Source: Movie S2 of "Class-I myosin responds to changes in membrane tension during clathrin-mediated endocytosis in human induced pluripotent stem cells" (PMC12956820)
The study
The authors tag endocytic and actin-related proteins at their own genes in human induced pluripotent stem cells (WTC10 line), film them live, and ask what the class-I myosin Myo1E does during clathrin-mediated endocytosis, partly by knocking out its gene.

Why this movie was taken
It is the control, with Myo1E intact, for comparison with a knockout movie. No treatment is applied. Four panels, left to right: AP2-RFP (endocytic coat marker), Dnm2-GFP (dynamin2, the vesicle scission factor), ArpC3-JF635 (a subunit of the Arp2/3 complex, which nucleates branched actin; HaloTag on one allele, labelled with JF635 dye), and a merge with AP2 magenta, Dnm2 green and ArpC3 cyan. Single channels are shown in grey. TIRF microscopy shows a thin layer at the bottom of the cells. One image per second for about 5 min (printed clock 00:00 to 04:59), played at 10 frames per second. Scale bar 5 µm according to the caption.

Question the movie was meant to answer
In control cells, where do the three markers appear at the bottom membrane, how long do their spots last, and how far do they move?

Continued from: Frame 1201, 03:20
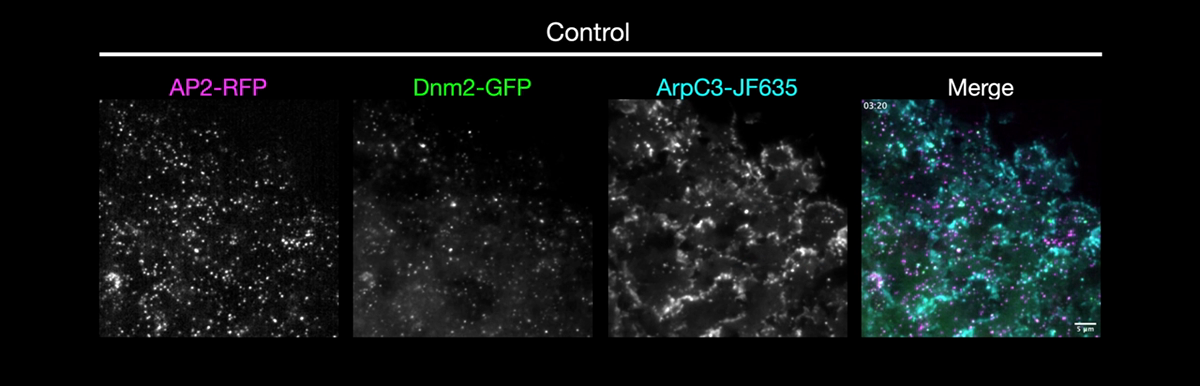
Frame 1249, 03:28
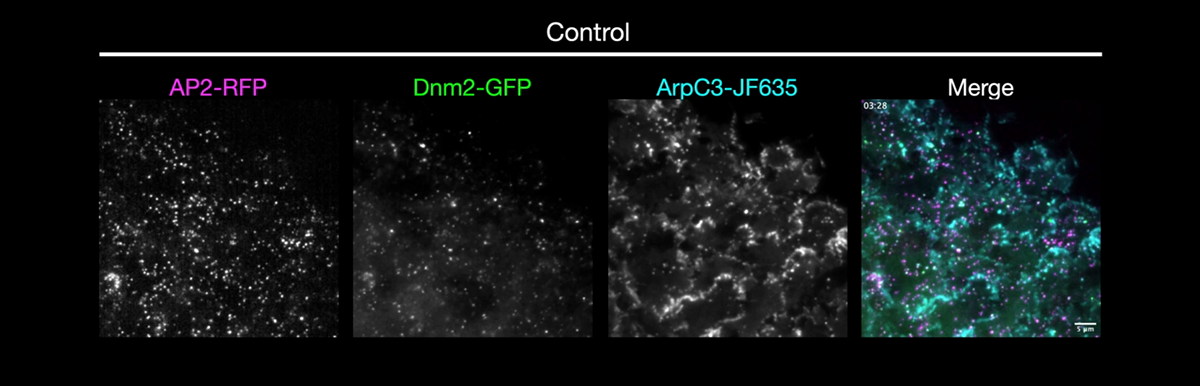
Over these eight seconds nearly all bright coats stay in place, while dynamin2 declines on two of them. At the brightest interior AP2 site, Dnm2 loses roughly a quarter of its signal while AP2 doesn't change, so dynamin is leaving a lasting coat. At the larger Dnm2- and ArpC3-rich site nearer the free edge, Dnm2 also begins to fall while ArpC3 and AP2 hold. Dynamin loss therefore isn't enough to infer scission. I see no clear case of all three signals vanishing together.

The curved ArpC3 band near the AP2 row becomes more continuous along the cell margin, and the thick interior arch thins slightly, probably reflecting local differences in nucleation and disassembly. The ring at the free edge persists without net advance. The core of the AP2 row doesn't shift with this nearby actin, so its coats are probably held by their own attachment to the membrane.

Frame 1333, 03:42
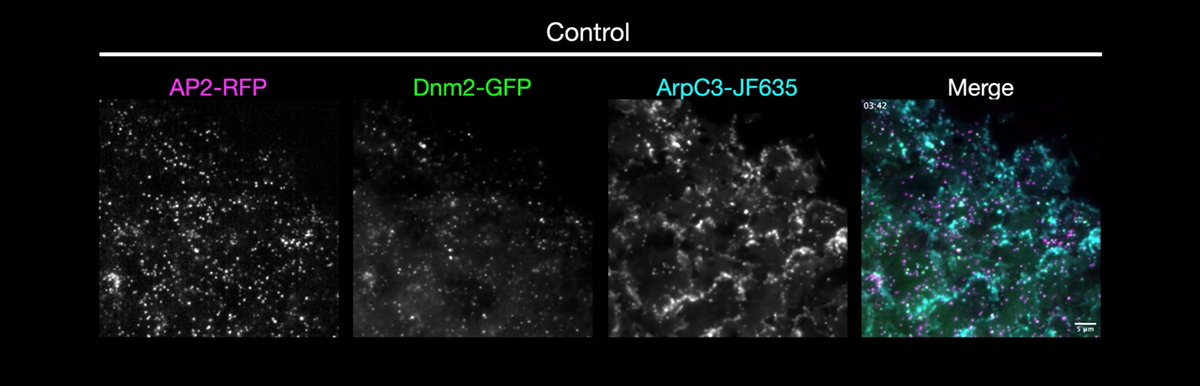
Dynamin2 shifts between neighbouring sites over these 14 seconds, while most bright coats keep their positions. The larger multi-marker site inward from the edge loses about half its Dnm2 and then about a third of its ArpC3, yet its AP2 doesn't fall. Late markers can therefore leave while the coat remains, which fits dynamin and actin exchange or one pit leaving a shared site better than the whole site departing. At the brightest interior AP2 site Dnm2 is nearly level, but a smaller coat just beside it gains Dnm2 more than twofold, and again no ArpC3 accompanies it. A Dnm2-rich spot by the AP2 row, with ArpC3 but almost no AP2, stays in place.

Branched actin reorganises locally. The broad ArpC3 patch next to the AP2 row sharpens into a narrower curved band, and a star-like cluster behind the free edge becomes more distinct, probably through local Arp2/3 nucleation. The edge ring becomes patchier without clear net advance. The core of the AP2 row keeps its arrangement, again suggesting that its coats are held independently of this remodelling.

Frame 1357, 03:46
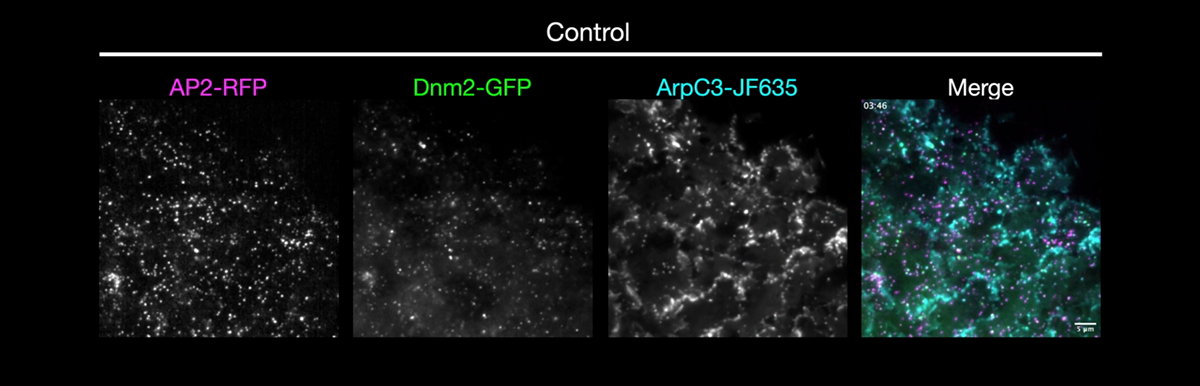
Over these four seconds the cells hold nearly the same arrangement, with only small adjustments in the branched actin. The curved ArpC3 band beside the tight AP2 row keeps its outline while the signal along it becomes slightly uneven, probably from local Arp2/3 gain and loss. The star-like cluster behind the free edge and the edge ring also persist, without clear advance.

The brightest isolated ArpC3 punctum and the group of small puncta enclosed by a thin arc neither move nor disperse, so these compact patches last longer than four seconds and seem held in place. The AP2 row keeps its spacing, and the bright Dnm2 site near the free edge remains. No site shows a clear joint loss of all three markers, so this interval adds no candidate scission. It is too short to separate plaques from slow pits.

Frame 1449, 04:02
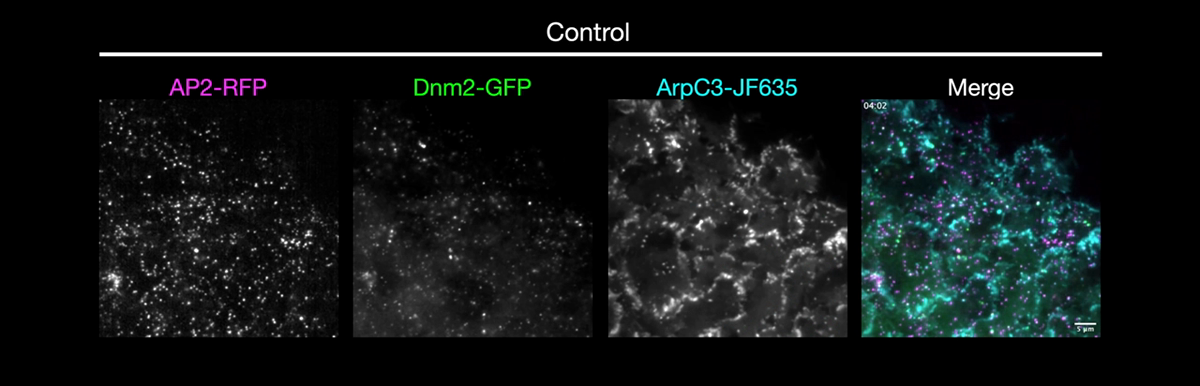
Coats continue to turn over while branched actin is remodelled around them; about one in five AP2 sites leaves its position in these 16 seconds. A site in the interior that had carried AP2 for some 40 seconds loses AP2 and Dnm2 together around 03:50, with no ArpC3 at any time, as a pit finishing without branched actin would. At a bright coat near the cell margin the opposite happens: Dnm2 and ArpC3 rise together, Dnm2 by about half, while AP2 changes little, which fits a pit entering its late stage.

The thick ArpC3 ribbon deep in the interior thins and becomes more beaded, while a short, faint arc nearby strengthens gradually and is clear by 04:02. Arp2/3 is probably disassembling in one place and nucleating in another. The curved band beside the tight AP2 row also becomes more beaded, yet the core of the row stays put.

The brightest isolated ArpC3 punctum persists without moving, and so does the group of small puncta enclosed by the thin arc, but its smaller partner has begun to dim and is down by about a third. The edge ring persists without net advance.

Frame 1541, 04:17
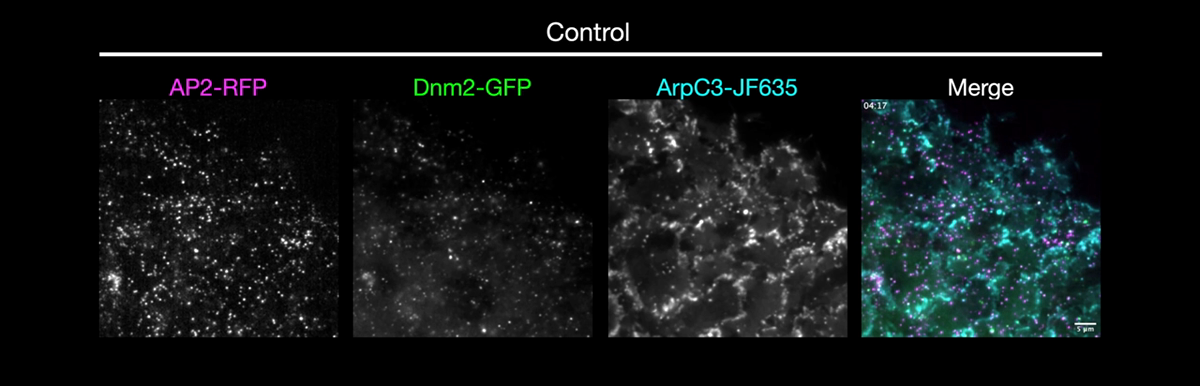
The bright coat near the cell margin that had gathered Dnm2 and ArpC3 by 04:02 now loses all three markers together, though slowly: by 04:17 Dnm2 is down by about a third, ArpC3 by about half and AP2 by about a fifth. A joint decline without movement fits a pit finishing or being dismantled, but it is too gradual to be read as one abrupt scission. Dnm2 also drops at the bright, elongated group farther along the free edge, mostly after about 04:09. Other interior Dnm2 spots persist, so general bleaching doesn't explain this.

Branched actin turns over among compact patches too. The smaller partner of the brightest isolated ArpC3 punctum, already dimming by 04:02, fades away in place, while a new punctum appears right beside the bright one by about 04:12 and strengthens to 04:17. The bright punctum itself doesn't move, so Arp2/3 is probably being lost at one site and nucleated afresh at another rather than a patch travelling between them. None of these puncta has AP2, so none can be called a pit.

Deep in the interior, the broad end of the ArpC3 ribbon thins further. The tight AP2 row stays in place, and the edge ring persists without clear advance.

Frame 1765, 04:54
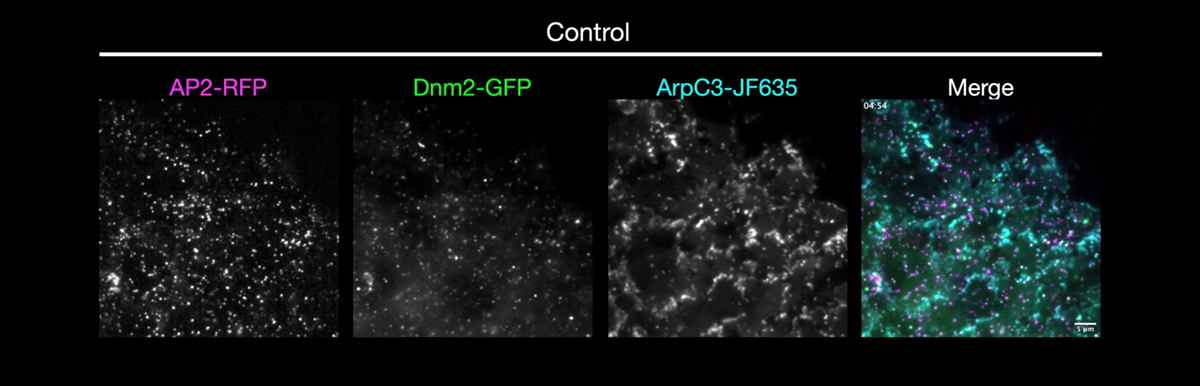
A complete pit cycle can be followed in the interior. AP2 appears at about 04:19, Dnm2 climbs steadily over the next 20 seconds as ArpC3 also builds up, and around 04:45 AP2 and Dnm2 vanish together within about four seconds. ArpC3 stays in place and declines more slowly. Coat growth, a dynamin peak and abrupt joint loss after about 26 seconds are what scission of a single pit should look like. The bright coat near the cell margin that was already declining loses ArpC3 and then Dnm2 by about 04:35, with AP2 fading last, so its end is more gradual. Another Dnm2 spot by the margin, with ArpC3 but almost no AP2, stays bright.

The brightest isolated ArpC3 punctum dims by about a tenth without moving. The neighbour that appeared around 04:12 peaks near 04:30 and has lost about a third by 04:54, so it lasts at least 40 seconds and slowly disassembles in place.

At the free edge Arp2/3 gathers into short, thick bars along the outer side of the ring from about 04:36 while the inner side thins. The boundary doesn't clearly advance, so this actin probably supports local ruffling. The ArpC3 band beside the AP2 row breaks into scattered pieces, yet the cluster of coats remains.

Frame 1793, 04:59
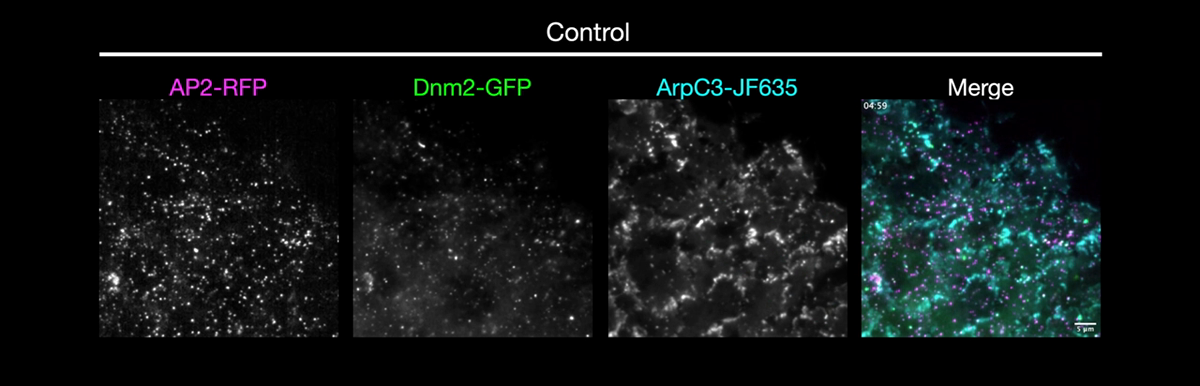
The cells keep nearly the same arrangement over these last five seconds, so the movie ends with endocytosis and cortical remodelling still in progress. Dense ArpC3 bars at the free edge, the hook-shaped interior cluster and the beaded ribbons hold their places, with changes no larger than brief fluctuations. The bright Dnm2 spot near the cell margin and the tight AP2 cluster also persist, and no new joint loss of markers is clear.

Across five minutes, this control shows coats, dynamin and actin puncta that form and disappear in place, typically shifting only about 0.3 µm, while ArpC3 ribbons reshape around them. AP2 positions lose half their occupants in roughly 45 seconds, ArpC3 puncta in about 30 and Dnm2 spots in about 20, but a minority of sites stay occupied for minutes. The AP2 row lasts as a group while most of its individual spots are exchanged, which favours repeated pit formation around a few stable coats over one unchanging plaque. Some bright Dnm2 and ArpC3 spots have little or no AP2 and may not be pits. Myo1E's contribution can't be read from this movie alone; it needs the knockout comparison.

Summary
These stem cells take up membrane through clathrin-coated pits. From other work, AP2 starts the coat, dynamin2 cuts the neck, and branched actin built by Arp2/3 helps at slow pits, to one side of the coat (PMC9217951). At any moment AP2 marks 300 to 400 sites; about four in ten carry Dnm2 and one in ten an ArpC3 punctum. Coats stay where they form but don't last: half of the AP2 positions are empty after about 45 seconds and only a fifth are still or again occupied after four to five minutes. Several sites look like finished pits. One inside the free edge loses its Dnm2, then AP2 abruptly, around 02:06; an interior one loses Dnm2 and AP2 by 02:43; another forms at 04:19 and loses both abruptly around 04:45. ArpC3 outlasts the coat at all three. Others, around 03:15 and 03:50, finish without ArpC3. The brightest interior coat gains and loses Dnm2 while its AP2 never falls. Meanwhile Arp2/3 remodels ribbons and edge ruffles, with no net advance of the cell edge.

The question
The movie answers this well for one field of cells. Position: AP2 is spread across the bottom membrane. Dnm2 overlaps it far more than chance, while ArpC3 overlaps only about twice chance because most of it lies in ribbons and ruffles (00:00 to 04:59). Lifetime: half of the positions are lost in about 45 seconds for AP2, 30 for ArpC3 and 20 for Dnm2, with a minority lasting minutes; flickering or merging of dim spots makes these approximate. Movement: spots typically shift about 0.3 µm, near the limit of what can be measured here, whereas one AP2-poor Dnm2 and ArpC3 spot slid 1.1 µm in the first minute. In the authors' knockout movie, counted the same way, about 58% of AP2 positions are still occupied after a minute, against about 40% here. That fits slower pits without Myo1E, but it compares one field with one field.

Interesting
1. ArpC3 outlasts AP2 and Dnm2 by roughly 5 to 15 seconds at three sites (02:06, 02:43, 04:45). Actin may disassemble slowly after the vesicle leaves, or may stay on the membrane beside it. I'm confident of the order at these sites, but not of how general it is. Averaging many events aligned to Dnm2 loss, with a pH-sensitive cargo to time scission, would test it.

2. The tight AP2 row persists as a group, but only about two of its eleven starting positions stay occupied throughout. It could be a hotspot where pits form repeatedly, or a plaque that sheds pits. I'm fairly confident of the exchange, less of its cause. Photobleaching AP2 there and correlative electron microscopy would separate these.

3. Some of the brightest Dnm2 and ArpC3 spots carry little or no AP2: the sliding edge spot that fades by 02:01, and an isolated ArpC3 punctum present from about 00:45 to the end. They could be clathrin-independent uptake, membrane tubules or adhesion-related actin. I'm confident that AP2 is low, but not of what they are. Adding clathrin and adhesion markers, and briefly inhibiting Arp2/3, would test this.

